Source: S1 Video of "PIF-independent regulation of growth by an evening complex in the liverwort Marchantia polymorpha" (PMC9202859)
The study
The authors change the activity of the putative evening complex genes MpLUX, MpEFL and MpELF3 in Marchantia and examine growth of the flat plant body (thallus), cell properties, gene expression and protein interactions.

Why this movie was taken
It follows young plants growing from gemmae (small vegetative propagules) with reduced, normal or increased MpLUX activity, side by side on one plate. Three gemmae per genotype are placed in rows: top, EF1pro:amiR-MpLUX (artificial microRNA knock-down of MpLUX); middle, EF1pro:MpLUX-GR (overexpressed MpLUX fused to the glucocorticoid receptor, which enters the nucleus when dexamethasone is present); bottom, wild type. The whole plate contains 25 µM dexamethasone. The text describes this growth in continuous light (LL). These are colour images with no reporter or stain mentioned. There are 40 frames; the frame interval, total duration and scale are not stated, and no clock or scale bar is seen in the first and last frames.

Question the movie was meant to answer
How do gemmae of the three genotypes compare in growth and form over time on dexamethasone?

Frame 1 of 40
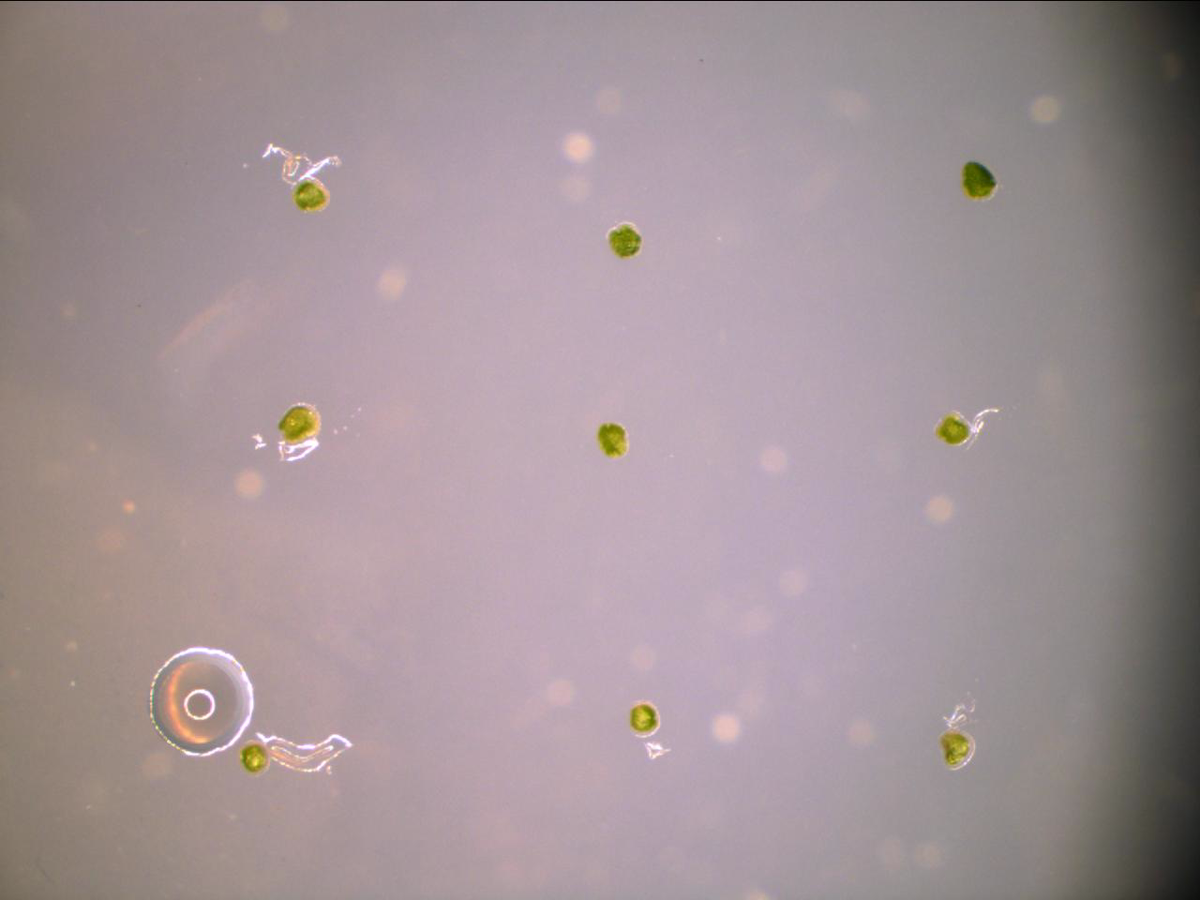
Each of the nine *Marchantia* gemmae is a small, flat clonal propagule built mainly of chloroplast-filled cells. A gemma normally carries an apical meristem in each of two opposite notches. It stays dormant in its parent's cup; once freed onto moist medium in light, it sends out rhizoids, and its apical cells resume dividing. Their daughter cells expand into a thallus, which branches as each meristem splits.

MpLUX is a DNA-binding protein, and in other plants LUX works with ELF3 and ELF4 in the evening complex, which represses clock and growth genes. The experiment asks how much MpLUX activity thallus growth needs or tolerates: the top row has it knocked down, the bottom row is wild type, and in the middle row dexamethasone should send overexpressed MpLUX-GR into nuclei.

At this point growth has barely begun in any genotype. All nine are compact and chlorophyll-rich, without thallus lobes or obvious rhizoids, and the right wild-type gemma is crescent-shaped, so it probably lies curled or tilted. The glassy strands beside several are probably disturbed agar. Notches are hard to resolve. Starting sizes already vary: the left MpLUX-GR gemma is the largest, and wild-type outlines average about a quarter smaller than those of the other two rows, so later differences should be judged against each plant's own start. No genotype effect on form is evident yet.

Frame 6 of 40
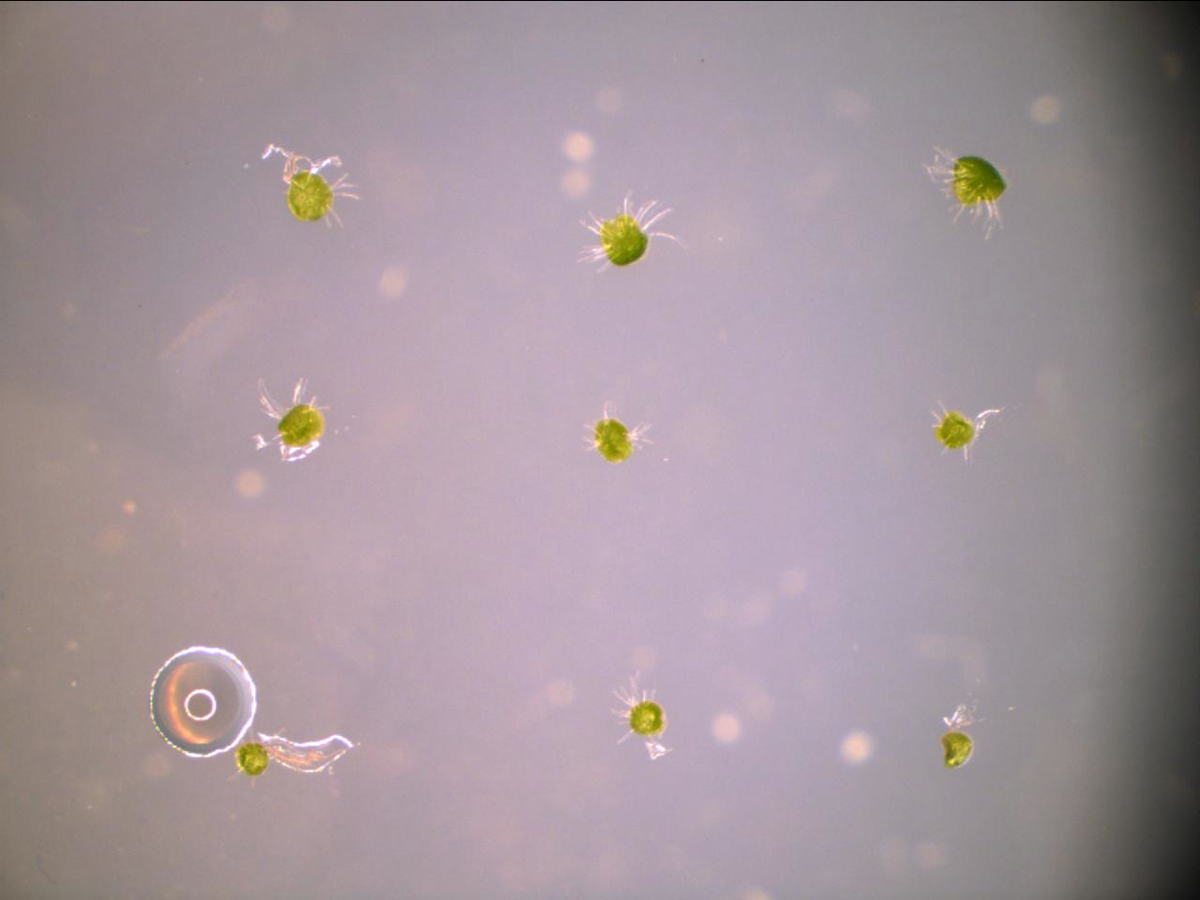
The gemmae have left dormancy and are sending out rhizoids, single cells that in *Marchantia* elongate at the tip from precursors set aside in the gemma surface. They anchor the plant and help it take up water. These fine hairs grow out within a few frames, while the glassy strands stay fixed, which fits disturbed agar.

The genotypes are starting out of step. One knock-down gemma shows rhizoids by frame 3 and all three do by frame 4. The middle wild-type gemma starts at frames 4 to 5, and the left wild type has a few short hairs from frame 5. MpLUX-GR rhizoids appear at frame 5 in the left and middle plants and frame 6 in the right, so they are hardly later than wild type. The right wild-type gemma has none clearly visible and stays crescent-shaped, perhaps tilted or curled.

Knock-down bodies have also spread most, to slightly more than twice their starting area against at most about 1.5-fold in the other six, probably mainly by cell expansion. Lower MpLUX may therefore speed early growth, but gemma maturity or agar contact could contribute. MpLUX-GR is not yet clearly slower than wild type.

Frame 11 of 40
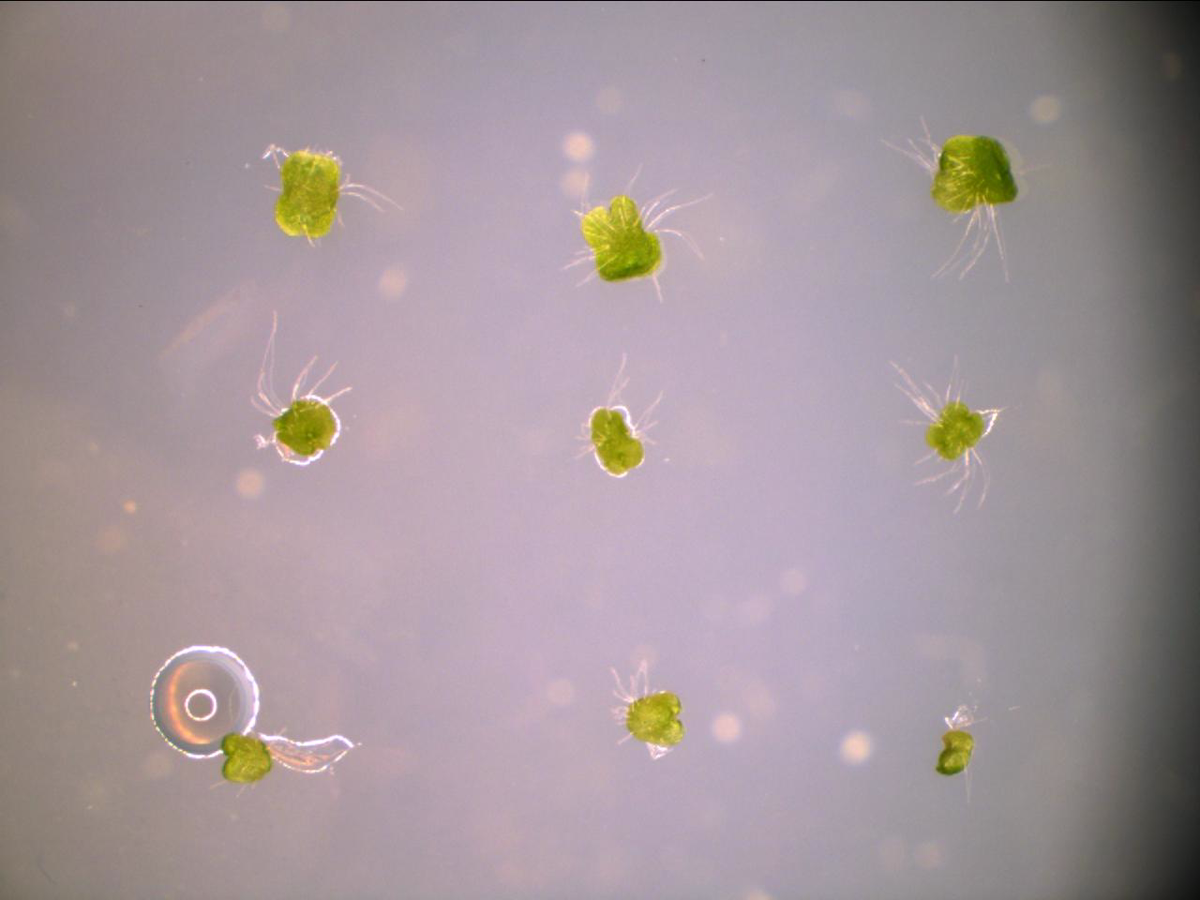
The gemmae have moved from establishment into thallus growth. Each apical notch probably keeps its small dividing cells in place while their daughters expand on either side, so lobes emerge and leave the notch as an indentation. The knock-down plants do this most strongly: all three broaden into squarish bodies, and the middle one has a deep cleft between lobes, visible from about frame 9.

The left and middle wild-type gemmae also enlarge well for their small starting size and become notched. The right one lags and still looks folded or tilted, so it is a poor guide. MpLUX-GR bodies widen less for their size, especially the left one, although the middle plant has become two-lobed.

Their rhizoids nevertheless lengthen markedly, so MpLUX-GR plants are alive and out of dormancy. High MpLUX activity may restrain division or expansion in the thallus more than rhizoid tip growth, but outlines cannot separate division from expansion, and three plants per genotype is few.

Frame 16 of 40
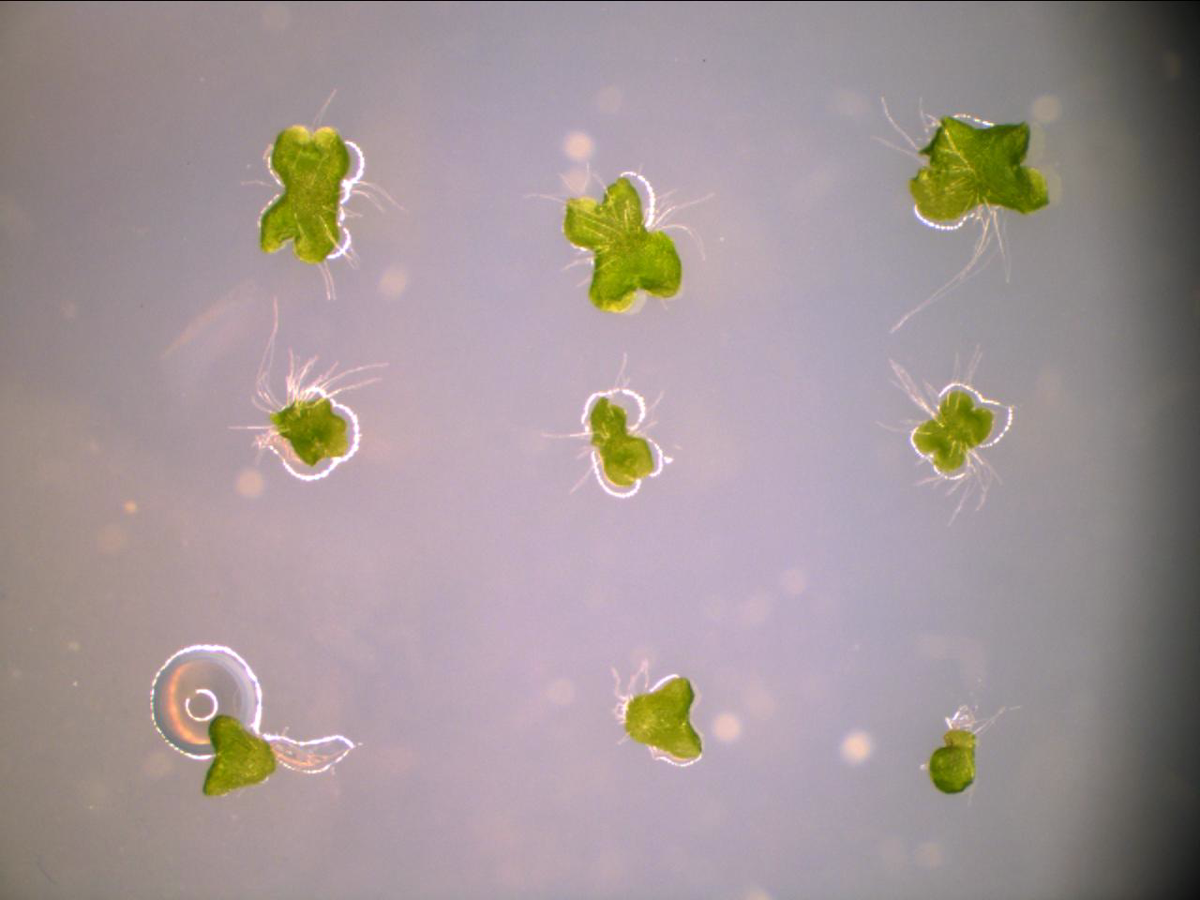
The two-ended architecture of a gemma is now showing. Knock-down plants push out paired lobes at opposite ends, giving waisted, four-lobed bodies, as expected if both apical notches are active and their daughters expand on each flank. The left and middle wild-type plants instead become heart-shaped around one obvious notch, so their second meristem may be delayed, damaged or hidden. The right wild-type plant is also one-ended: a rounded lobe swells from a pale base that hardly grows.

Proportional growth has evened out between these two genotypes. From frame 11, knock-down areas increase about 1.9- to 2-fold and wild-type areas about 1.7- to 1.9-fold, including the late-starting right plant. The knock-downs' larger size may therefore owe much to their early start rather than to a faster rate now.

MpLUX-GR plants gain least, about 1.4- to 1.7-fold, yet become scalloped or lobed. The middle one is waisted and the right one four-lobed, so MpLUX-GR plants can also grow from two ends. Their notches still pattern the margin, suggesting that high MpLUX mainly limits enlargement, though division and expansion remain inseparable. The bright rims around several plants are probably water film, not tissue.

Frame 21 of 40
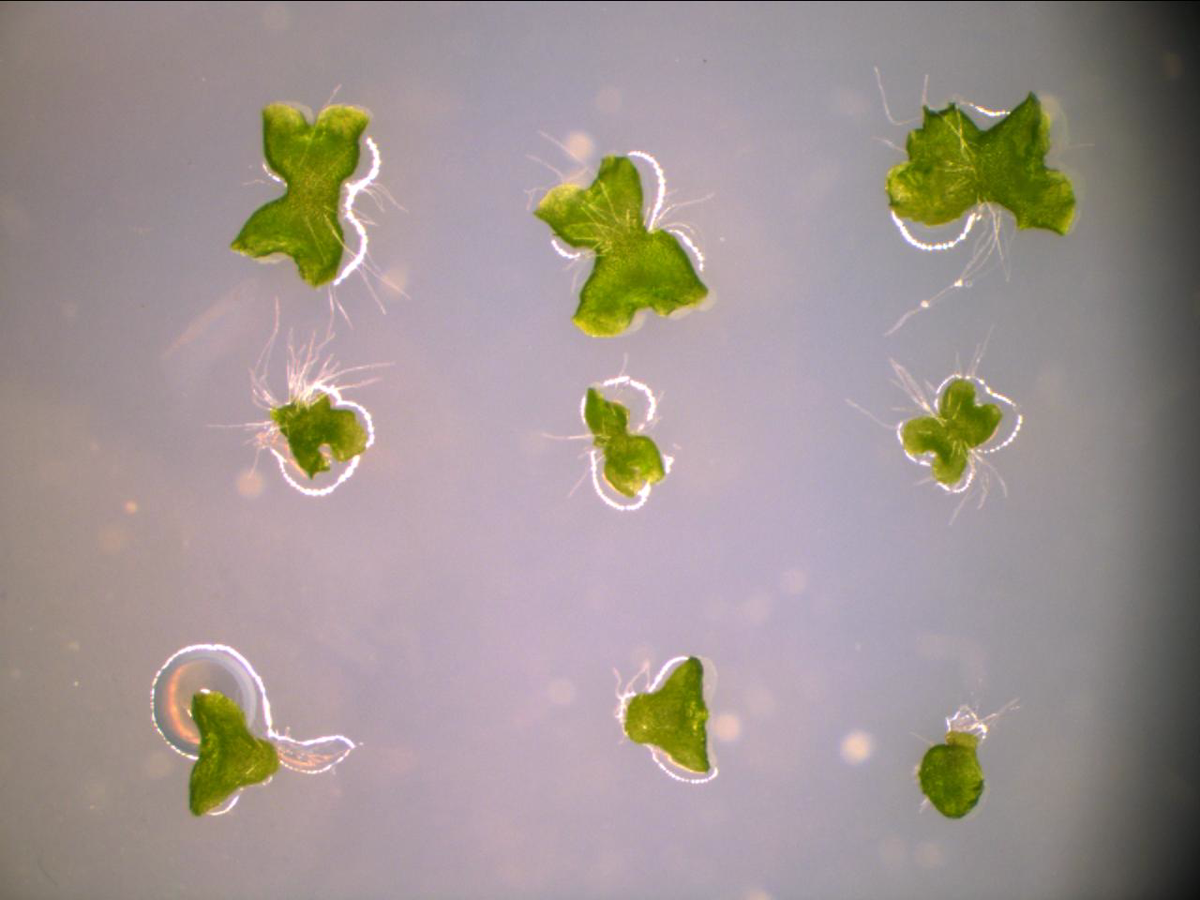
Growth is now concentrated around the apical notches. In the knock-downs, each pair of lobes extends and splays outward while the waist barely widens, turning the bodies into bow-ties. This fits young cells produced near each notch expanding on its flanks, while the older central gemma tissue contributes little. The left and middle wild-type plants do the same at one end only: their flanks spread from a narrow base into near-triangular bodies, still with no obvious second active notch. In the middle one the notch fills in to an almost straight margin with the first small bumps at its floor, as expected if new tissue is being added between the flanks. The right wild-type plant enlarges as a rounded lobe, also from one side of a static base.

MpLUX-GR plants keep growing slowly. The left one opens a deep cleft by about frames 19 to 20, probably a notch outpaced by its flanks, although a fold is possible, and the right one's paired lobes separate further. Their lengths increase by roughly a quarter, against about a third in most knock-down and wild-type plants, so high MpLUX slows enlargement without stopping it or abolishing the notch pattern. Knock-downs are not clearly outpacing wild type proportionally; their two active ends and head start may explain much of their size.

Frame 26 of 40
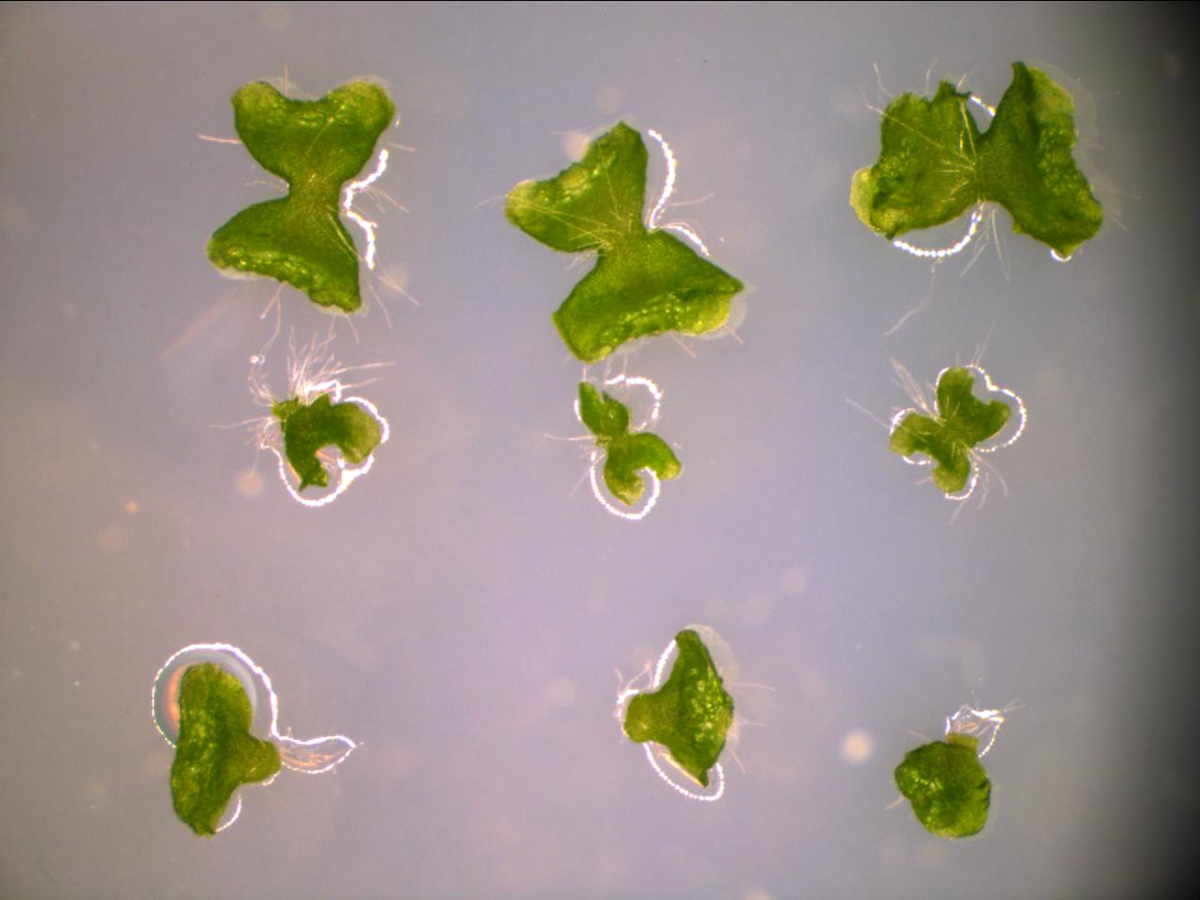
The thallus is now probably differentiating and beginning to branch. Knock-down and wild-type plants develop a bumpy, glinting upper surface that first lines the floors of the notches, clear by about frames 23 to 24. In *Marchantia*, dorsal tissue derived from the notch forms air chambers that roof over the photosynthetic cells, so this texture may mark young chambers, though buckling or surface water could contribute. The left knock-down's upper notch also widens from a V into a broad trough, and the middle wild-type margin bulges outward between its flanks. Both fit a notch splitting and a central lobe growing between the new apices, the sequence described for wild-type gemmalings [PMC5226888].

MpLUX-GR plants still grow mainly at their lobes. The left one's cleft widens, and the middle one's lower end opens into two arms around a notch. Their areas increase only about 1.25- to 1.3-fold, against about 1.7-fold in the knock-downs, and surface texture is sparse, perhaps reflecting delayed maturation.

The left and right wild-type plants match the knock-downs proportionally and the middle one gains about 1.5-fold, so MpLUX knock-down gives no clear rate advantage here.

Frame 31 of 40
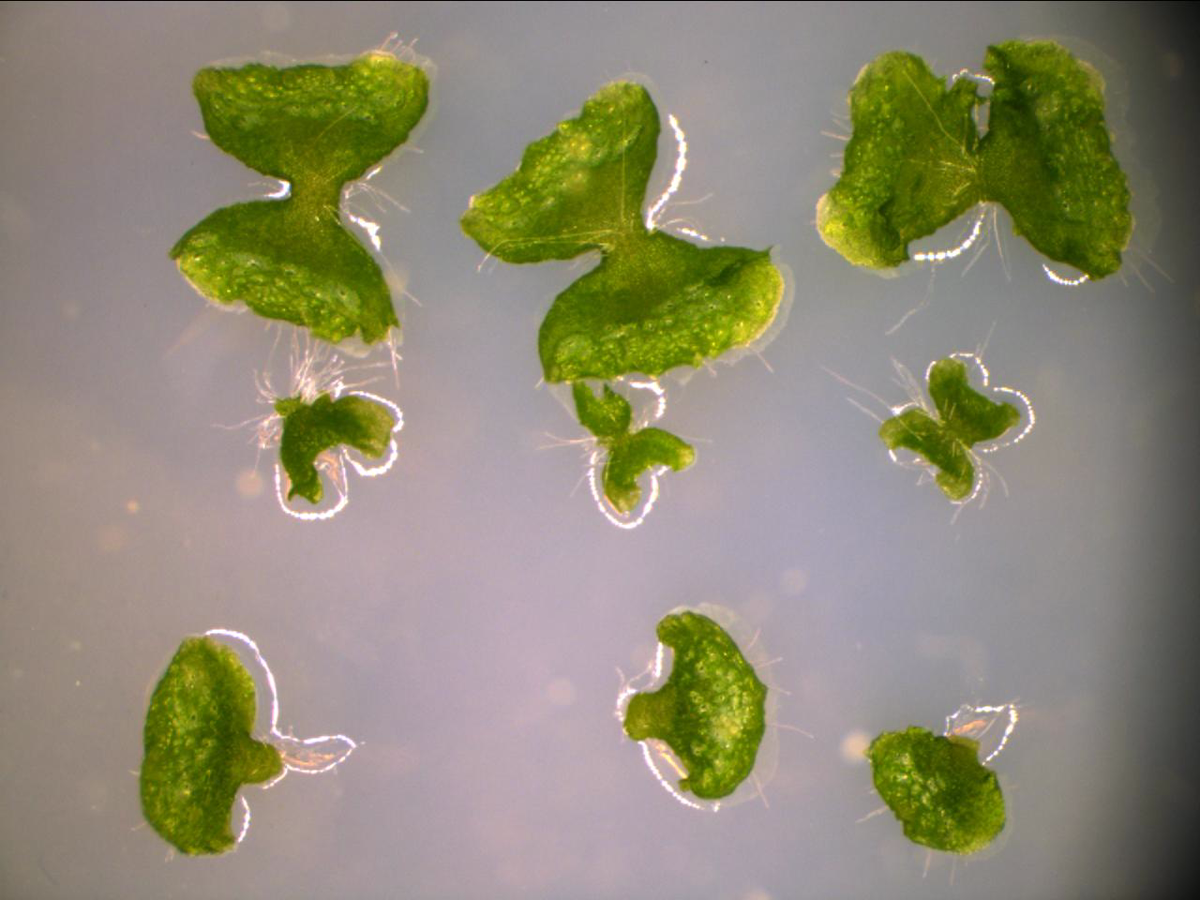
The knock-down and wild-type plants continue from simple notched growth into branching. When a *Marchantia* notch meristem splits, tissue between the two new apices grows out as a central lobe. The left knock-down's concave upper end has filled into an almost straight margin, and the middle wild-type body has rounded into a kidney shape on its narrow base. Individual apices cannot be resolved, and uncurling could contribute.

Spaced, dome-like bumps spread inward from the margins and become more regular, strengthening the air-chamber reading. A few dark, pale-rimmed pits, probably the first resolvable air pores, appear among them in the left knock-down's lower lobe and the right wild-type plant by about frames 30 to 31. The central waists and bases barely widen.

Knock-down and wild-type areas increase about 1.7- to 1.9-fold, again without a clear rate advantage for knock-down. The left and right MpLUX-GR plants gain only about 1.25-fold. The right one's two notches become shallower, so the same filling-in may be starting there later than in the other genotypes; bumps are few. High MpLUX therefore probably delays branching and maturation as well as slowing enlargement. A knock-down margin has now reached the tips of the middle MpLUX-GR plant, so its later growth may be obstructed.

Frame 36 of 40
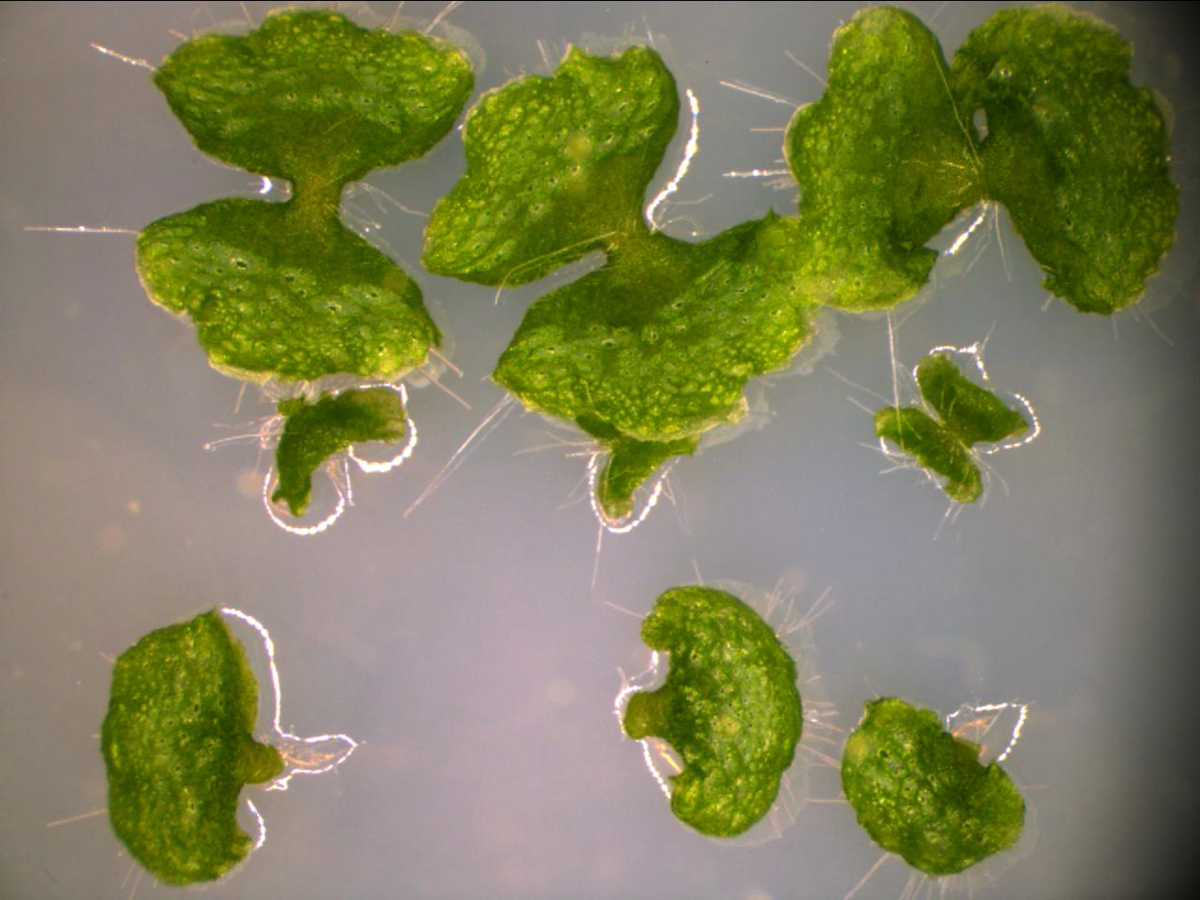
The knock-down and wild-type thalli are maturing as they expand. The pale-rimmed dark pits become more numerous and distinct, mainly inside the knock-down lobes, while smaller, crowded bumps line the margins. The pits are probably air pores opening above air chambers, with older tissue inward of young notch-derived tissue. Wild type shows the same: pits now dot the middle and right plants, where polygonal outlines resembling chamber walls surround them, and are fainter in the left one. Convex, scalloped knock-down margins fit continued branching, and long rhizoids now radiate over the agar.

Wild-type areas increase about 1.7- to 1.8-fold, and the left knock-down, measurable until frame 35, grows at a similar rate. The left and right MpLUX-GR plants gain only about 1.25-fold. In the right one the notches fill almost to straight margins, leaving two blunt bars joined at the waist, which fits late central-lobe growth. Both carry only fine bumps and no resolvable pores, consistent with slowed growth and delayed maturation.

Crowding now complicates comparison: the middle and right knock-downs meet at about frame 34, and a middle knock-down lobe progressively covers the middle MpLUX-GR plant. That plant's apparent shrinkage is concealment, and shading or obstruction may also affect it.

